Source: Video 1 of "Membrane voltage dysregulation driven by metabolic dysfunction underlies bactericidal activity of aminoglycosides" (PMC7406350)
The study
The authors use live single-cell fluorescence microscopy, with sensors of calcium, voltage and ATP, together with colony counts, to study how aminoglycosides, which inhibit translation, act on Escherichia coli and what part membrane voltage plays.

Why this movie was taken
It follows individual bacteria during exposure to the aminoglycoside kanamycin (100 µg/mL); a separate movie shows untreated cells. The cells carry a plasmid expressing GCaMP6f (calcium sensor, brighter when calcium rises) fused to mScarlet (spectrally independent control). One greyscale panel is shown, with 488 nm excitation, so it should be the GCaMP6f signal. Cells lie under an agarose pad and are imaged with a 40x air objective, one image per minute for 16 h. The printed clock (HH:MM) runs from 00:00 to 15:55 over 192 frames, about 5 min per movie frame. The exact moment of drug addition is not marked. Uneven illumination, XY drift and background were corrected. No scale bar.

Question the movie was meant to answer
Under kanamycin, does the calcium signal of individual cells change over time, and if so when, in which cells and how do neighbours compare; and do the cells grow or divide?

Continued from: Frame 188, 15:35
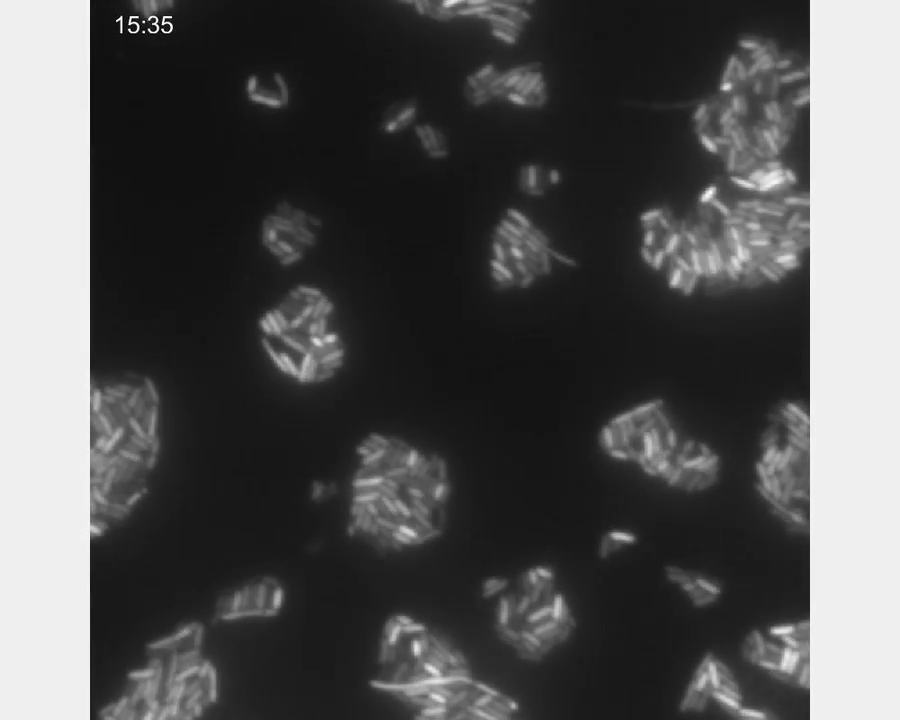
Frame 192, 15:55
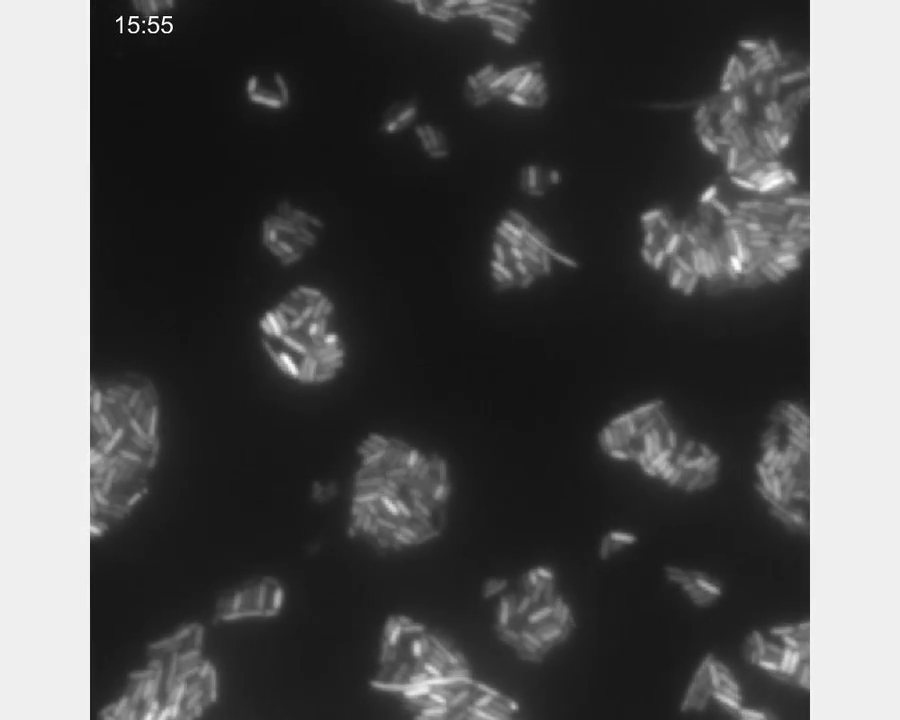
Calcium is still pulsing in single cells as the recording ends, often reversing within five minutes. In the crescent colony, the rod at the notch is bright at 15:35, dim at 15:40 and bright again at 15:55. Inner rods there are bright at 15:40, subside by 15:45 and are bright at 15:50, then fade while a rod beside them stays bright. The short filament is brighter along its protruding length at 15:45, fainter at 15:50 and bright again at 15:55, acting as one unit.

Such quick reversals fit repeated calcium entry and export, probably with voltage changes, rather than fixed damage.

In the central lower colony, the edge rod that was bright for hours relights at 15:40 to 15:45 together with the parallel rod next to it, and both are low by 15:50, so local grouping persists without a traceable wave. Colony outlines hold, with no divisions I can identify. Arrested cells thus keep active calcium dynamics for nearly 16 hours. That does not mean they could regrow: in other work, two hours at this kanamycin dose cut colony counts about a million-fold, and transients marked the cells that stayed arrested (PMC8148219). Here regrowth is untested.

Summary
*E. coli* normally keeps cytosolic calcium low by energy-dependent export and holds an inside-negative voltage by pumping protons. Kanamycin binds the ribosome and causes mistranslation. GCaMP6f reports calcium directly and voltage only by inference.

For the first hour the cells grow as slowly as untreated ones and almost none flash, apart from one rod at 00:10. From about 01:00 scattered rods and a filament brighten. By 02:00 roughly one separable cell in six has fired, by 04:00 about half and by the end about four in five, yet only about one in twenty is elevated at any moment. About three-quarters of the rises occupy a single five-minute view. New rises are most frequent between about two and eight hours, then fall to about half that rate. Some cells appear bright for hours: some are bursts with brief gaps, but one edge cell stays bright from 07:40 without a gap and fades slowly by 12:55. Growth stops at three to four hours, after the calcium disturbance begins. Calcium entry with intermittent depolarization, followed by renewed export, is the likely mechanism. Recovery suggests many arrested cells retain enough membrane integrity and energy for export, which is not the same as being able to regrow.

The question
The movie answers most of this. Calcium signal clearly changes in individual cells: compare 00:00 with 02:05, 08:05 and 11:35. Rises begin at about one hour and continue to 15:55, in large colonies, small groups and filaments. Neighbours usually differ, as in the three-cell group at 08:05; sometimes adjacent rods brighten together, without a traceable wave, and any shared timing is confined to rods about a cell length apart. Colonies enlarge about 17% by 04:05 and then stop, while untreated cells gain about 44% by then and nearly double in area by six hours. I identify no divisions, though crowded packing could hide some. Untreated cells show few such flashes throughout, which ties the flashing to the kanamycin condition, with one field of each. Drug-addition time and mScarlet are not shown, so I cannot measure the delay precisely or rule out sensor-level differences in slow changes. Voltage and viability are not measured.

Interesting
1. Cells that seem to recover can flare again, and one cell shows both short and long elevations: the base cell of the U-shaped trio flickers until 09:20, then is bright at every view from 09:45 to 11:10. Duration may reflect changing export capacity rather than cell type. I am confident of the switching, not the cause. Simultaneous voltage, ATP and calcium imaging at seconds resolution would test it.

2. Nearby rods sometimes brighten together, as in the crescent colony at 11:35. Shared ancestry, local conditions or a released ion could link them; chance and scattered light remain possible, so my confidence is low. Lineage tracking, comparison with shuffled traces and perfusion that washes away released factors would separate these.

3. The lower filament pulses along its whole length: it brightens at 01:10 and is mostly back by 01:15, and at 07:10 it is bright, then dark at 07:15 while rods beside it stay bright. A continuous cytoplasm and membrane may behave as one electrical unit. I am fairly sure of the shared rise, but not its propagation. Fast imaging of filaments with calcium and voltage sensors would show whether it starts locally.

